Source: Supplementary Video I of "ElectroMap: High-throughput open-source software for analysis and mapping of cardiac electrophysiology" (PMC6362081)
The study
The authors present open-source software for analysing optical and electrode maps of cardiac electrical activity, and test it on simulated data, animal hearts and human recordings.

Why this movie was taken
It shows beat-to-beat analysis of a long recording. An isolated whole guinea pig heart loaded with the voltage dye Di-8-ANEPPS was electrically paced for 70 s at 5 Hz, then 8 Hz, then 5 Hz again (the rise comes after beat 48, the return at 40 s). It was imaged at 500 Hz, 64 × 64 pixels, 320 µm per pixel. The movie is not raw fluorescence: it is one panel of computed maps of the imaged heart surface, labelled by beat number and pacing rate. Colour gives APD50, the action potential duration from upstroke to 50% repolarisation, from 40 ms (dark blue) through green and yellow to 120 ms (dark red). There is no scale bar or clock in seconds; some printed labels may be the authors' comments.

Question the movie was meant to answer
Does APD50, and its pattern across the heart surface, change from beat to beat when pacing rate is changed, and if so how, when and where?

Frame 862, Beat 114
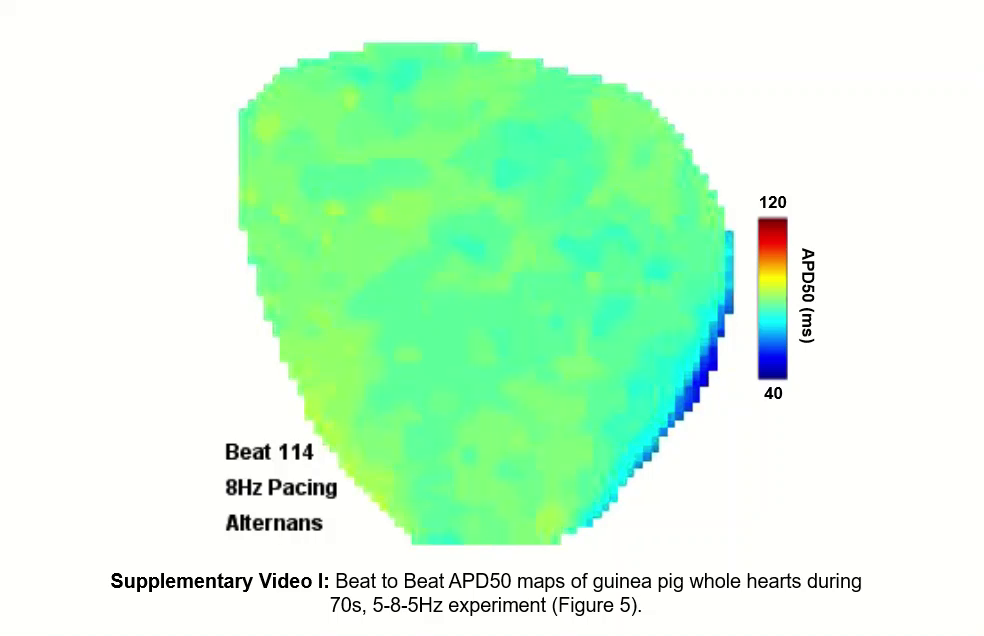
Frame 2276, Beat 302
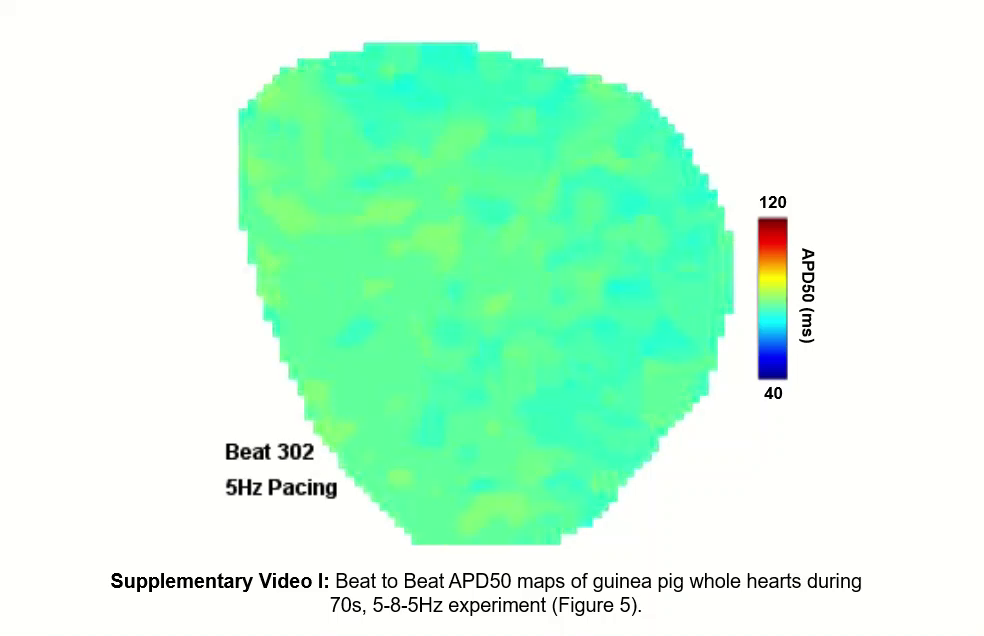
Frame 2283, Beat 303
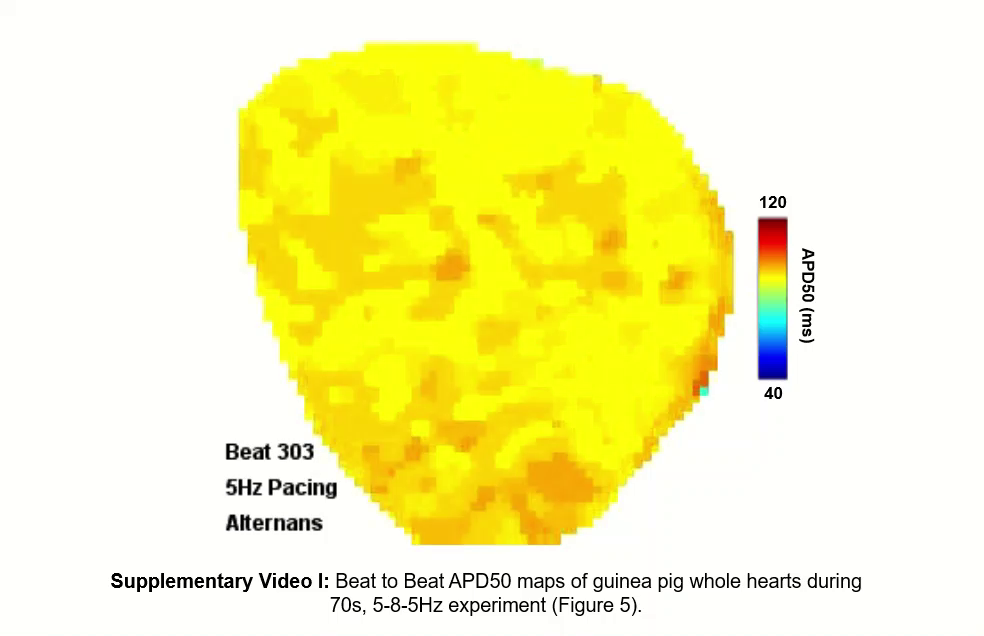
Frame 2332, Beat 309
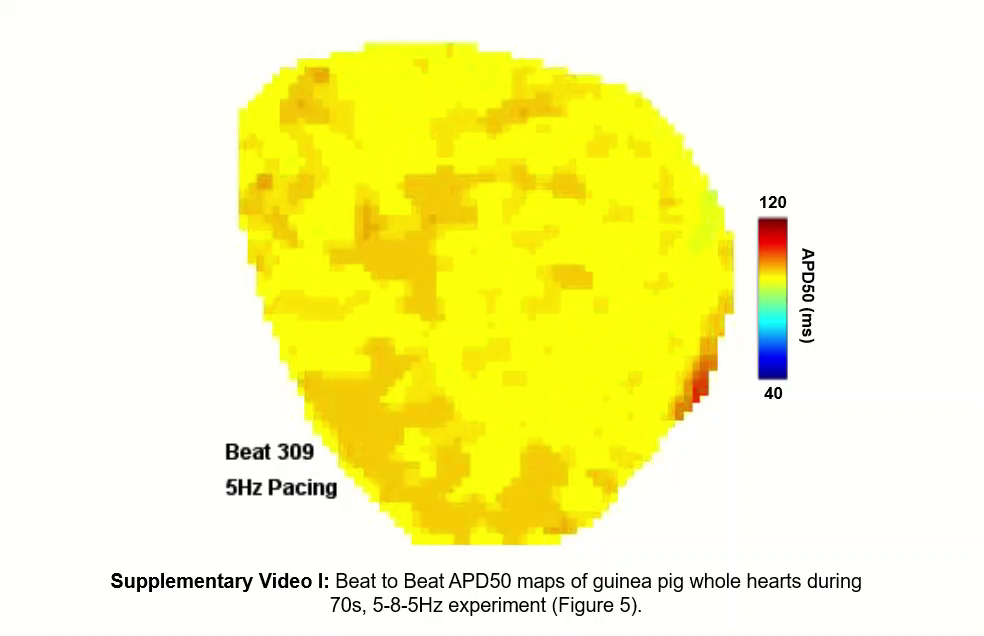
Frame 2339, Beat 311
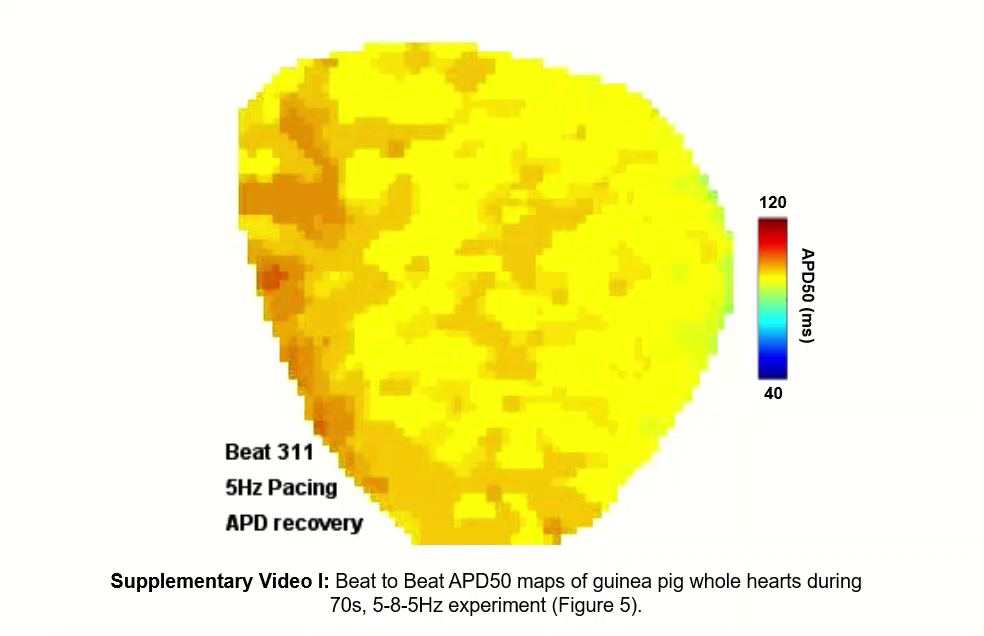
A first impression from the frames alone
Small persistent alternans has the parity expected from sampling: 125 ms is 62.5 camera frames. At 500 Hz one frame lasts 2 ms. A 200 ms cycle is exactly 100 frames, but a 125 ms cycle is 62.5 frames, so at 8 Hz every second beat is sampled half a frame (1 ms) later. A perfect odd-even order that appears only at 8 Hz, stays locked for about 250 beats and measures 1-3 ms late in the train is near the size this could create. The background does not mention it. Against a pure artefact: the larger 3-5 ms difference at the presumed apex exceeds one frame, and the sign is shared by nearly all tissue, whereas activation spread over several milliseconds should produce alternating bands of opposite sign. Inference: sampling may create or bias the smallest alternans, especially the roughly 1 ms at the presumed base, while the larger component may be real.

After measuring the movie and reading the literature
Sustained 8 Hz alternans is not sampling artefact
In one guinea pig heart paced faster, all 240 of 240 beats examined kept alternating between slightly longer and shorter, and the camera-timing explanation fails because the sampling pattern visible in the maps does not repeat every two beats.

After the step from 5 to 8 Hz this one heart alternates long-short for the rest of the fast train. In 240 of 240 beats (60-299) the labelled odd beats are longer, while the surface-mean difference falls from 3.2 to 1.8 ms. It vanishes at 5 Hz. It is graded: about 0.9 ms late at the upper, presumed basal surface and 3.5 ms at the lower right tip.

The first reader proposed that a 125 ms cycle, 62.5 camera frames, could make this order. The tests that would settle it, raw traces or pacing at 124 or 126 ms, cannot be run here. The idea is fair, because the authors place upstroke on a whole frame and interpolate repolarisation. Simulated identical beats do give false alternans at 62.5 frames, but about 1 ms at most, in stripes of opposite sign that cancel over the surface when activation spreads over 25 ms. The movie shows one sign over 98% of pixels, 84% above 1 ms late in the train.

The sampling ripple itself is faintly visible. Fine bands resembling activation isochrones move with beat number at 0.370 and about 0.13 cycles per beat. In simulation, 62.5 frames gives a peak at exactly 0.5, whereas a cycle off by 0.13 frame from a half or a whole frame gives 0.37 or 0.13. Beats of the same parity shift by about a quarter cycle per pair; exact half-frame locking allows none. A band template from late beats recurs in earlier beats at 0.135 (0.38) and 0.365 (0.28), above all 82 other frequencies (at most 0.163), but not at 0.5 (0.065). This meets the reader's refutation condition that half-frame parity should have reversed.

Limits count against certainty. The ripple is only 0.03-0.05 ms after cross-validation, noisier simulations hid it, and bands artificially injected at 0.5 were not recovered without circularity. So absence at 0.5 is weak evidence alone; the rolling, the size and the single sign carry the case.

I conclude that true APD alternans, triggered by the rate step and relaxing over about 30 s, explains the bulk (inference, about 90%). Its cellular cause is untested. Incomplete recovery may bias its size. Steep restitution at short cycles in the supplement makes it ordinary.

The paper plots the fork in Fig. 5b and the movie prints 'Alternans'; the text stresses the first four beats. The same group reports apex-base heterogeneity after a similar step. What remains new is a negative answer to a technical question.

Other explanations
A. Half-frame sampling creates the sustained alternans: about 2%. For: nominal 125 ms is 62.5 frames; only at 8 Hz. Against: ripple not at 0.5, size above 1 ms, one sign, smooth decay. Near-synchronous activation (0.5 ms spread) could give -0.88 ms of one sign, but many bands are seen.

B. Sampling biases the smallest basal alternans (0.9 ms late): about 8%. The component at 0.5 along the bands is 0.004-0.005 ms, below background, but weak injected bands would also have been missed, so this null alone is not evidence. The argument against B rests on the rolling ripple.

C. Another alternating measurement error, such as short diastole changing the 50% level: about 6% as main cause, about 25% as a contributor. Fig. 5c traces do not return to baseline after some long beats just after the step. Not separable without raw traces.

D. Alternating stimulus interval or activation latency as driver: about 10%. A simulated 0.6 ms odd-even latency produces both 0.37 and 0.13 peaks, but phase estimates were inconsistent.

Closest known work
PMC6362081 (source, opened): same recording; plots and labels the alternans. Nearest; what is left as new is only the negative answer to the half-frame question.

PMC7607254 (opened): same group; a guinea pig heart stepped 5-8-5 Hz, apex-base heterogeneity just after the step, and lower wave similarity at the left ventricular apex than right ventricle at 90 ms. Same kind of gradient; does not follow small alternans through 8 Hz or test sampling in the passages read.

PMC5787134 (passages opened): guinea pig, Di-8-ANEPPS, 500 Hz, apical pacing; APD alternans with a 5 ms threshold, above most of what is measured here.

PMC8080775 (passages opened): COSMAS interpolates activation at half amplitude and averages even and odd maps; would avoid upstroke quantisation, no half-frame case discussed in the passages read.

Searches on sampling-made alternans showed no such report in titles or abstracts.

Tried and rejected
My first injection control (0.28-0.34 for 0.1 ms) was partly circular, because the injected bands included beats used for the template. Non-circular versions failed: injected bands up to 1 ms reached at most 0.186, below that block's 95th percentile of 0.216; an independent-frequency template also failed, the whole-train 0.37 and 0.13 phase maps agreeing only 0.08. The positive control kept is the natural one: the same template finds the ripple at 0.135 but not 0.5.
The earlier ripple size of 0.21 ms was noise-inflated; cross-validated it is 0.032 ms at 0.37 (background p95 0.019), and the 0.13 component was below background in that split, though 0.052 ms in early beats along the late template.
High-noise simulations missed built-in ripples. Lag autocorrelation was too noisy. The template transfers weakly to 5 Hz (0.22). Even/odd ripple phases differ inconsistently between windows. Surface alternans shows no clear modulation at ripple phase (0.05 ms).

